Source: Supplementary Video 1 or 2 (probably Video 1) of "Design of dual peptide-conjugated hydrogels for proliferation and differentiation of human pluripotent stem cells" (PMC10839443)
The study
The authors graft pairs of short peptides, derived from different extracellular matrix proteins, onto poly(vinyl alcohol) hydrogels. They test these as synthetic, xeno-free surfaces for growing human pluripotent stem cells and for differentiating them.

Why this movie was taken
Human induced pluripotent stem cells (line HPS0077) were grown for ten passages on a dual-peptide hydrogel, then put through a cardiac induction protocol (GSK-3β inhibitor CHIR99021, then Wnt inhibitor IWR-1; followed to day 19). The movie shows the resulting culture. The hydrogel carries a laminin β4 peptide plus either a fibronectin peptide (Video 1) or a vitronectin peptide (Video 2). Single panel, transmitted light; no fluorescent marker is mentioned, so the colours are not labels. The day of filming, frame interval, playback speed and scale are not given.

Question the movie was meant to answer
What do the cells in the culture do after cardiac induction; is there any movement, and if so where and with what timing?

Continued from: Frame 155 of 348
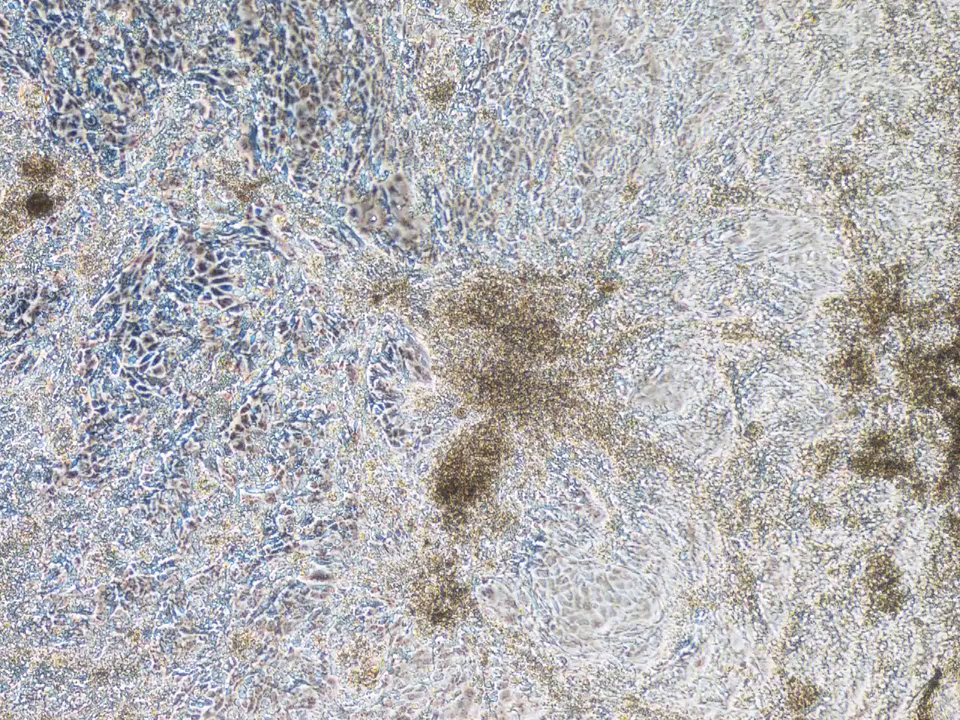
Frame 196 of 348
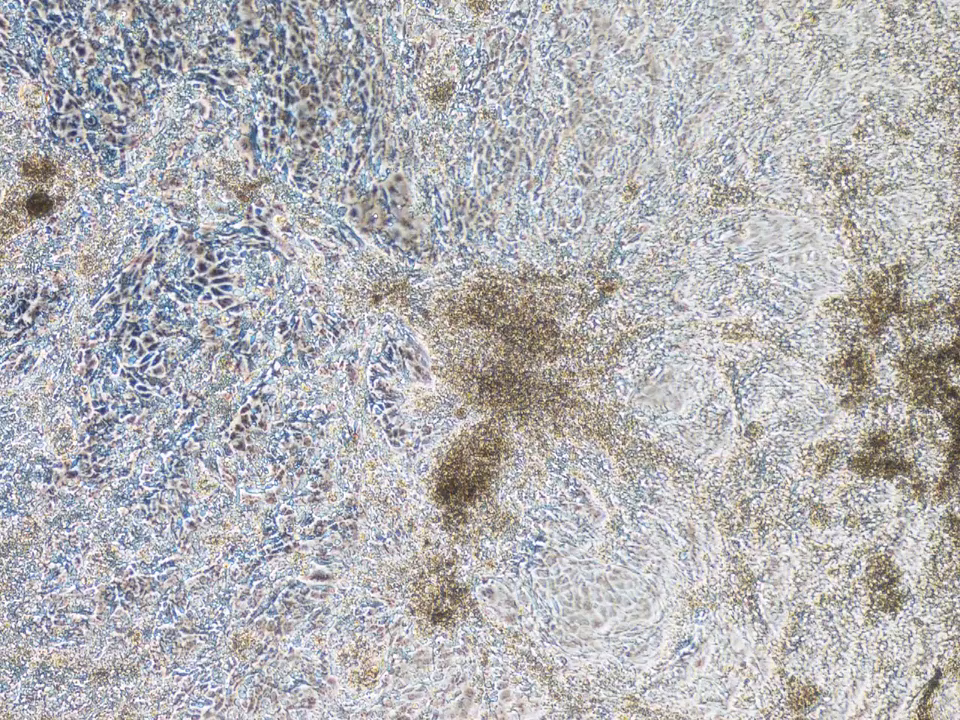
The mound rests from frame 155 to frame 196, in the same long pause that followed its first beat. The last few percent of its previous shortening fade by about frame 185, and no contraction of the usual length interrupts it. No early extra beat appears either; in cardiomyocytes such beats can come from afterdepolarisations or a competing pacemaker site.

The next beat, however, is already under way elsewhere. At frames 195 to 196 the cells at the strand junction, between the mound and the distant masses, begin to draw toward one another while the mound has not moved. The same sequence preceded the mound's first two contractions, so this small focus is unlikely to beat independently; it and the mound probably share one rhythm, with the junction moving first. That makes the junction, or tissue near it, a candidate for the leading site, although only motion is visible and compression may blur the exact order by a few frames. About 88 frames separate this junction twitch from the previous one, close to the first interval. The dense distant masses stay still.

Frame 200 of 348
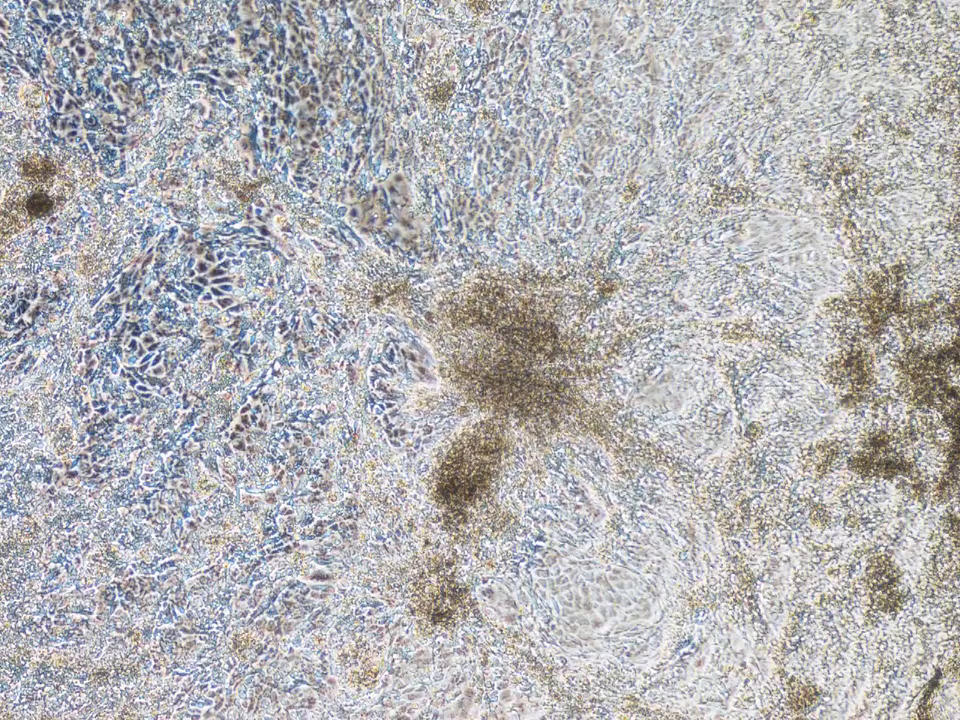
The mound beats a third time, close to the predicted moment, so its contractions now look rhythmic. It is still at rest in frame 197, smears around the same lower-middle centre at frame 198, and by frame 200 is mostly sharp again, with about nine-tenths of its shortening done and slight blur left in the strands. Shortening thus nears its peak within about three frames, much faster than the earlier relaxations, as expected when cardiomyocytes release calcium abruptly but clear it more slowly.

The mound's onsets are now about 89 and 88 frames apart. Repeated exposures make such timing uncertain by a frame or two, so the intervals are effectively equal. Near-equal intervals suggest that one dominant group of pacemaker-like cells entrains the tissue through gap junctions. The strand junction again moves first, by about three frames, and is fully drawn in by frame 199, which makes it or its surroundings a possible leading site. The neighbouring island's edge and the near end of the lower lobe are pulled toward the mound, while the dense distant masses do not beat.

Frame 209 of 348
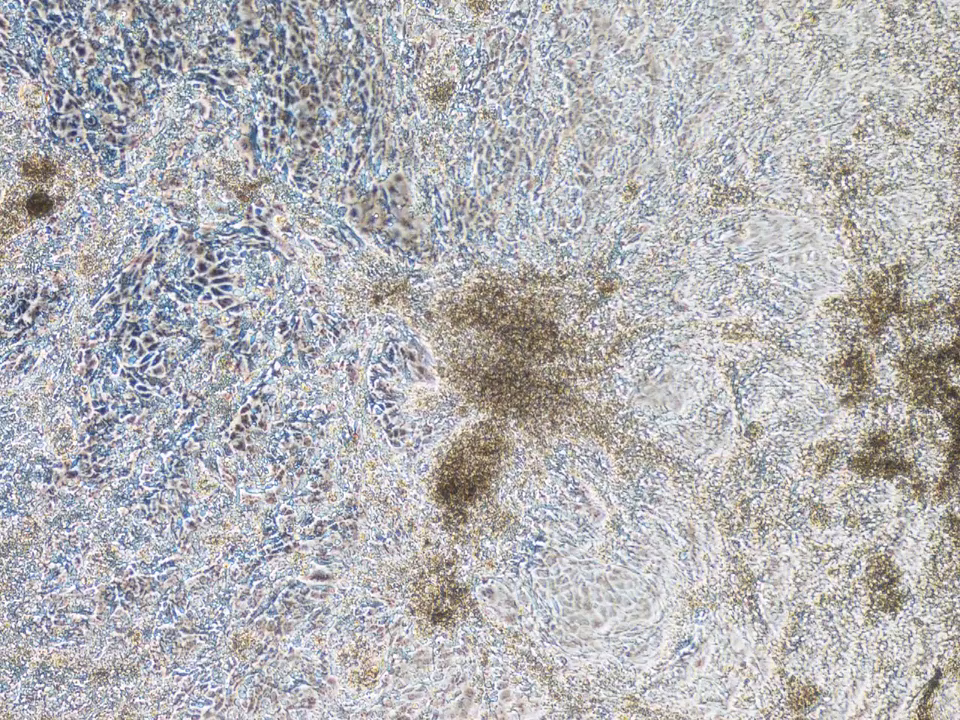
The mound holds its third contraction, then begins to relax. From frame 201 to frame 207 its cells stay compact and mostly sharp, at full shortening, with the lower flank and the neighbouring island's edge drawn inward. At frame 208 it gives way: by frame 209 about a third of the shortening is already lost, and the island's edge has moved back outward a little.

Rapid shortening followed by a hold repeats the first beat. Such a hold is expected if calcium stays high enough to keep cross-bridges cycling: in other iPSC-derived cardiomyocytes, L-type calcium current sustains a long action-potential plateau, and force falls only as SERCA and sodium-calcium exchange remove calcium. Similar timing after similar pauses suggests that calcium handling recovers fully between beats, though neither voltage nor calcium is measured here. The lower lobe stays stretched toward the mound during the hold and eases back as the mound lets go. The strand junction is already loosening from about frame 205, slightly ahead of the mound. The dense distant masses do not beat.

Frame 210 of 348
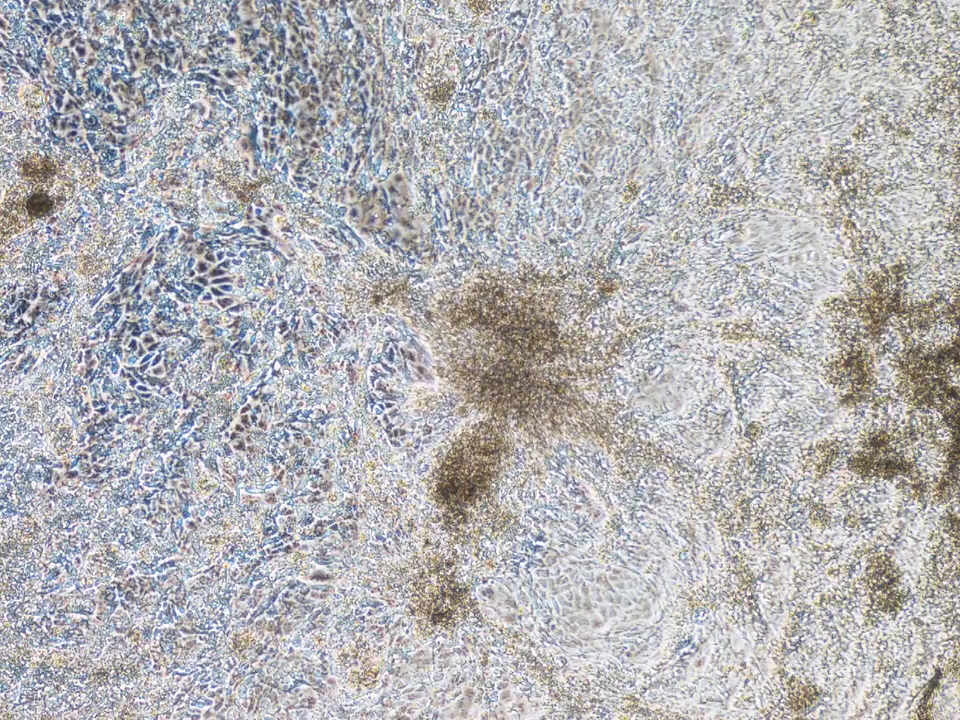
The mound goes on relaxing from its third beat, now in visible motion. Its cells, mostly sharp a frame ago, smear along lines fanning from the lower-middle centre, most strongly along the lower flank and into the strand base beside it. The flank moves outward, and a little over two-fifths of the shortening has been lost.

Fast re-lengthening comes about 12 frames after onset, much as in the first beat, so contraction duration appears to repeat along with the interval. Similar action-potential length and calcium removal would explain this: as calcium falls, cross-bridges detach and stretched neighbours probably recoil. The upper mound stays more grainy and sharp than it did at onset, which fits relaxation being slower than shortening, or those cells moving less. The lower lobe and the island's edge are returning with the mound, as passively pulled tissue should; the dense distant masses remain still.

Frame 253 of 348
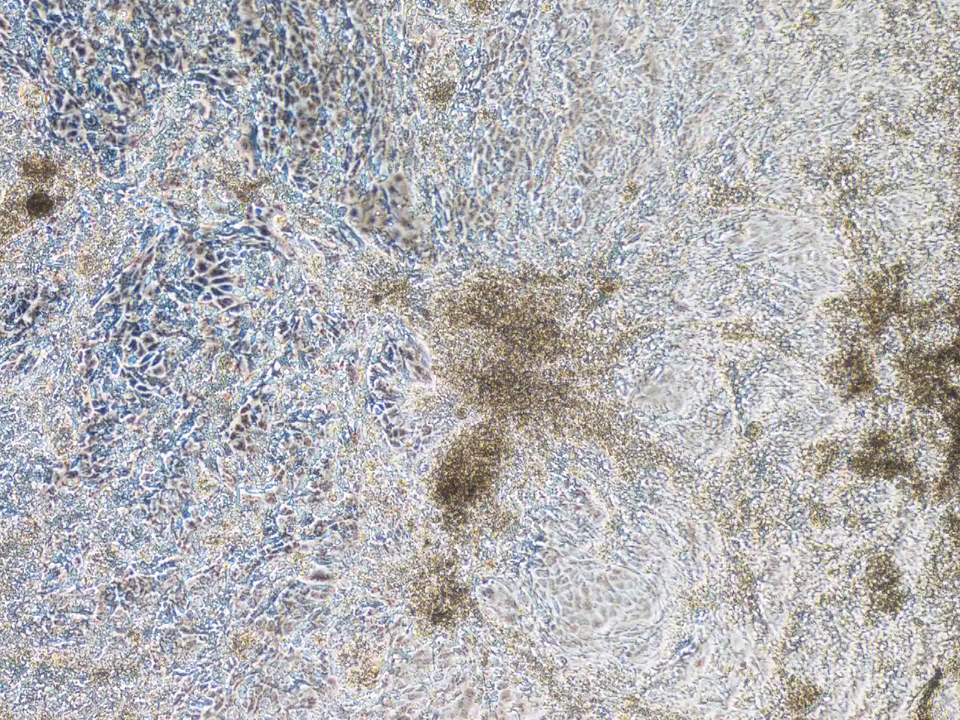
The mound finishes its third relaxation and settles into another pause. Its cells fan out in smears at frame 210, keep only slight blur along the lower flank at frame 217, when about a quarter of the shortening remains, and are sharply resolved again by frame 224, with the flank and strand bases spread back outward. Re-lengthening slows toward its end, probably because calcium removal and elastic recoil both weaken as they approach their resting levels. The last tenth fades slowly between frames 224 and 253, the same tail seen after the first two beats.

The main cycle again lasts roughly 20 to 25 frames, and peak shortening matches the first beat, so duration and strength repeat along with interval, with no sign of fatigue or lasting deformation. The strand junction spreads apart again as well, and neither it nor the lower lobe or the dense distant masses beats during the pause. If the same slow pacemaking continues, the mound's fourth onset should fall near frames 286 to 287; this pause is still too short to test it.

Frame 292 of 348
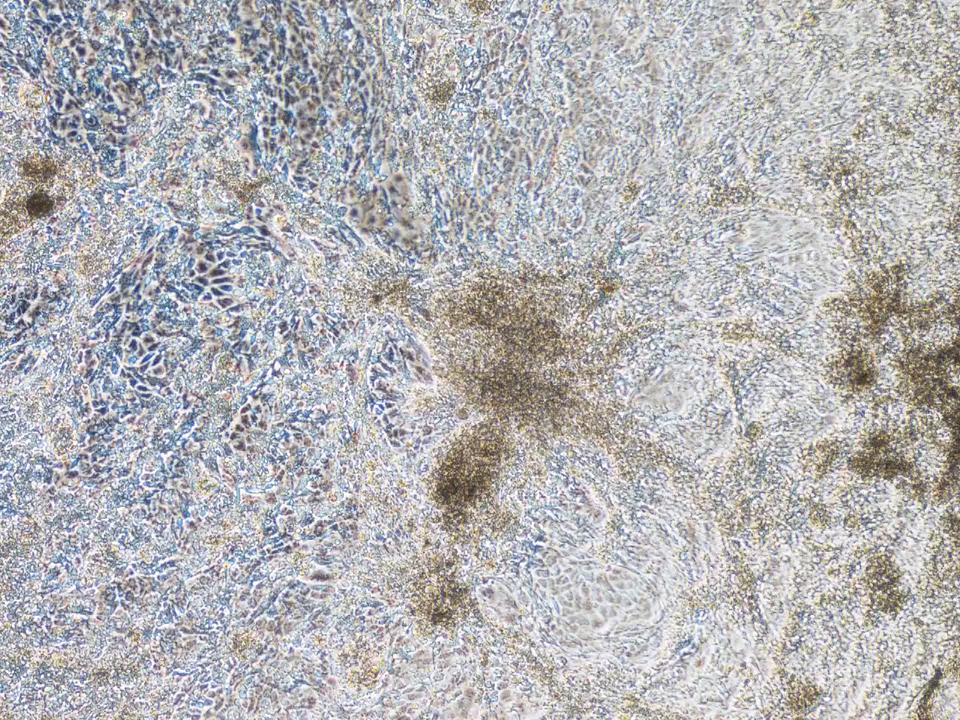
The pause ends and the mound's fourth beat has just begun. From frame 253 the mound rests, losing the last trace of its previous shortening, and it is fully relaxed at frame 290. At frame 291 its lower middle, left side and lower flank are drawn inward by about two-fifths of a full contraction, and frame 292 largely repeats that exposure, so the cells look sharp although they are already displaced. The strand junction once more moved first, starting near frame 289.

The onset comes about 93 frames after the third, against earlier intervals of about 89 and 88. The beat is therefore a few frames later than predicted, and repeated exposures account for part of that. In other iPSC-derived cardiomyocytes, beat intervals vary because pacemaker currents and spontaneous calcium release reach threshold at slightly different times, which could explain the rest. That the small junction focus and the mound are late together suggests that they share one pacemaker rather than keeping separate time. The dense distant masses do not beat.

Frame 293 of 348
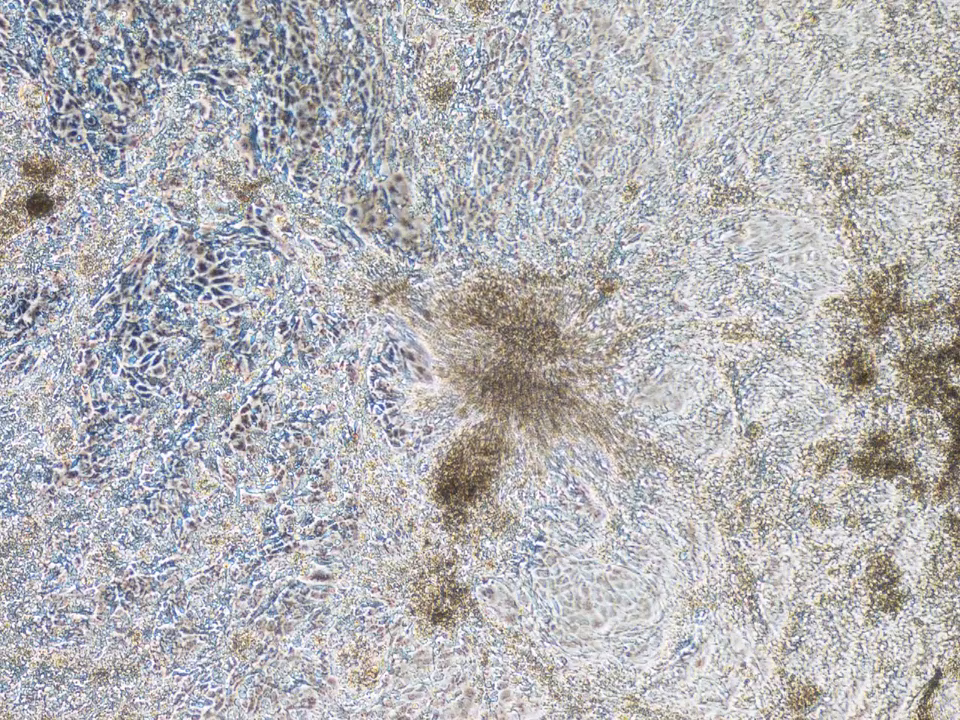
The mound's fourth contraction, begun two frames earlier, is now in full motion. Its cells, sharp but already partly drawn in at frame 292, smear along lines fanning from the mound's middle, where grains stay better resolved, as expected where opposing pulls meet. The movement is inward and the lower flank has covered nearly two-thirds of its excursion.

The three intervals between mound onsets are now about 89, 88 and 93 frames: a slow rhythm that varies by only a few percent, with no clear trend, and camera sampling adds a frame or two of scatter. One dominant pacemaker group would probably explain this. The longer wait was a slightly long interval, not a missed beat or a stopping pacemaker.

The strand bases, the neighbouring island's edge and the small cluster at the mound's upper-left strand blur too. The lower lobe smears slightly where it meets the mound; its far end has barely moved, which suggests passive tugging. The strand junction is already fully drawn in. The dense distant masses remain still.

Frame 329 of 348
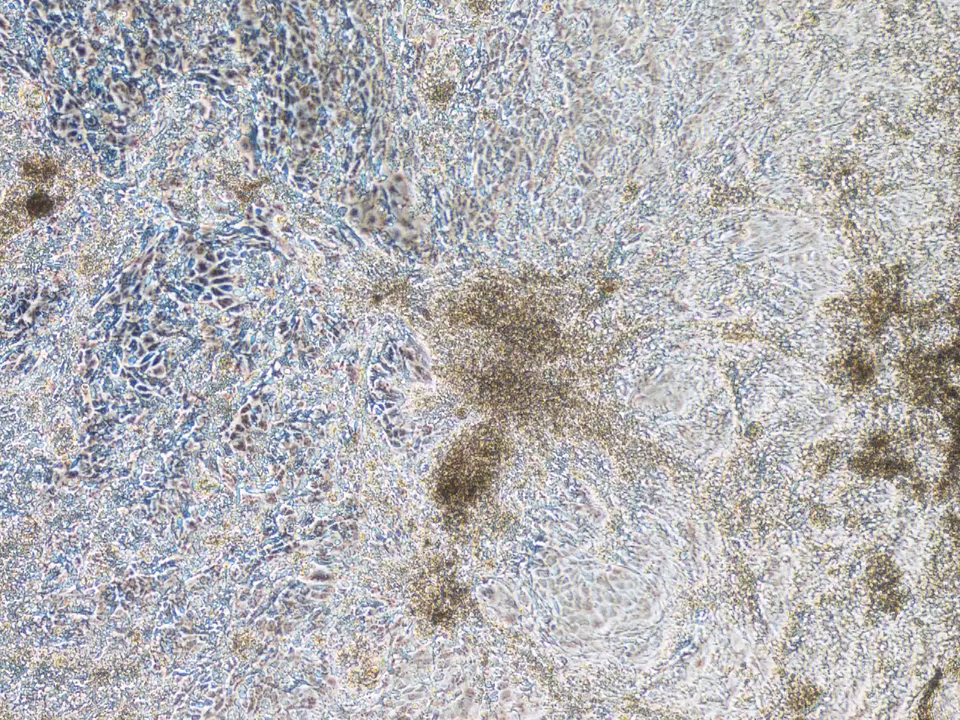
The mound completes its fourth beat and returns nearly to rest. By frame 299 its cells are compact and mostly sharp, close to peak shortening, with the lower flank and the neighbouring island's edge drawn inward. Near frame 305 they smear again, most strongly along the lower flank, as the mound re-lengthens. By frame 311 only about a tenth of the shortening remains, and that fades to a few percent by frame 329, the same slow tail as before.

This contraction, measured at half its height, lasts about 13 frames, against roughly 11 to 12 in the earlier beats, and reaches nearly the same peak. The difference is within the coarse sampling, so neither a longer beat nor a link to the slightly longer pause before it can be claimed. Similar height and length after each pause fit action potentials and calcium releases that repeat closely, with ion channels and stores probably fully recovered each time. The strand junction again loosens before the mound, from about frame 293 to 301, while the lower lobe is pulled and released with the mound. The dense distant masses do not beat.

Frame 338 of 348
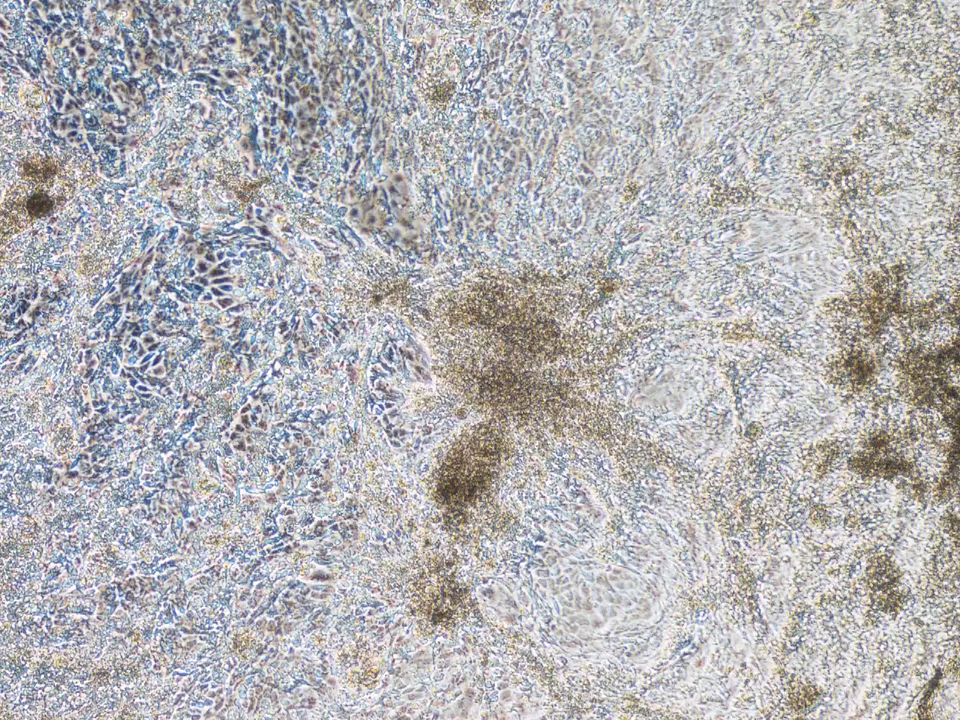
The mound stays relaxed, in the pause after its fourth beat. From frame 329 to frame 338 its cells remain sharply resolved while the last few percent of its shortening go on fading, and the strands, the thin islands and the distant masses beyond them stay quiet. Nothing here suggests an early extra beat or a second group of cells beating on its own.

Only about 47 frames have passed since the mound's fourth onset, little more than half of the shortest interval so far, so this silence is expected and says nothing new about regularity. At that pace the fifth beat would fall near frames 379 to 384, after the movie ends. Underneath, calcium is probably low and cross-bridges mostly detached while pacemaker cells drift slowly toward threshold, though neither is measured. The recovered resting outline also gives no sign that the tissue is peeling from the hydrogel after four pulls.

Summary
The central mound works as a small, spontaneously beating tissue, probably coupled iPSC-derived cardiomyocytes. It contracts four times, starting at about frames 21, 110, 198 and 291. In each beat its cells shorten together within a few frames toward a shared lower-middle centre, hold briefly, then re-lengthen; fast relaxation comes about 10 to 15 frames after onset. After 20 to 25 frames about nine-tenths of the shortening is undone, and the rest fades over some 40 frames or more, probably by viscous recoil. A second, much weaker focus lies where thin strands meet between the mound and the distant masses. Its cells draw together in every beat, about a tenth as far as the mound's, starting two to six frames earlier and loosening earlier. In cardiomyocytes, calcium release drives shortening, SERCA and sodium-calcium exchange allow relaxation, and gap junctions synchronise the cells; none of these was measured here. The neighbouring island's edge and the lower lobe, especially its near end, are dragged toward the mound. The dense distant masses and most of the flat layer show no beat. The mound regains its shape after every pull, and the movie ends during rest.

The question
Yes, after cardiac induction part of this culture beats. Movement centres on the mound, with passive pull nearby and a faint local contraction at the strand junction. Frames 21–42 show the first cycle, 110–133 the second, 198–224 the third and 291–317 the fourth. Timing is answered partly. Mound onsets are about 89, 88 and 93 frames apart, a slow, regular rhythm, but the unknown frame interval and repeated exposures prevent a beat rate. The study's companion movie also beats, eight times at intervals of roughly 64–84 frames, but shows another peptide-grafted gel. Cardiomyocyte identity is strongly suggested, not proven. Without a peptide-free control, neither movie shows what the peptides contributed or how efficient differentiation was.

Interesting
1. The strand junction moves before the mound in all four beats. It may contain or lie near the pacemaker, or may simply carry less load. I am fairly confident that it contracts, less so of the lead, because compression can blend faint motion across frames. Motion is also a poor guide to electrical order: in spontaneously beating iPSC-cardiomyocyte sheets, excitation spread from one region while contraction started at several sites (PMC7511828). Voltage or calcium imaging, then cutting the strand between junction and mound, would test it.

2. The lower lobe touches the mound and is similarly dense, yet is only stretched: its near end follows about a third as far as the mound, its far end about a tenth. It may be non-cardiac, uncoupled or too stiff to shorten visibly. Passive following is fairly certain, the cause unknown. Calcium imaging, electrical pacing, and troponin T and connexin-43 staining would separate these.

3. Visible pull fades within less than one mound width, and the shape recovers each time, quickly at first and then slowly. The hydrogel and firmly attached neighbours may absorb the load viscoelastically; the hydrogel's share is a guess. Traction-force microscopy with beads, on gels of different stiffness and peptide density, would measure it.

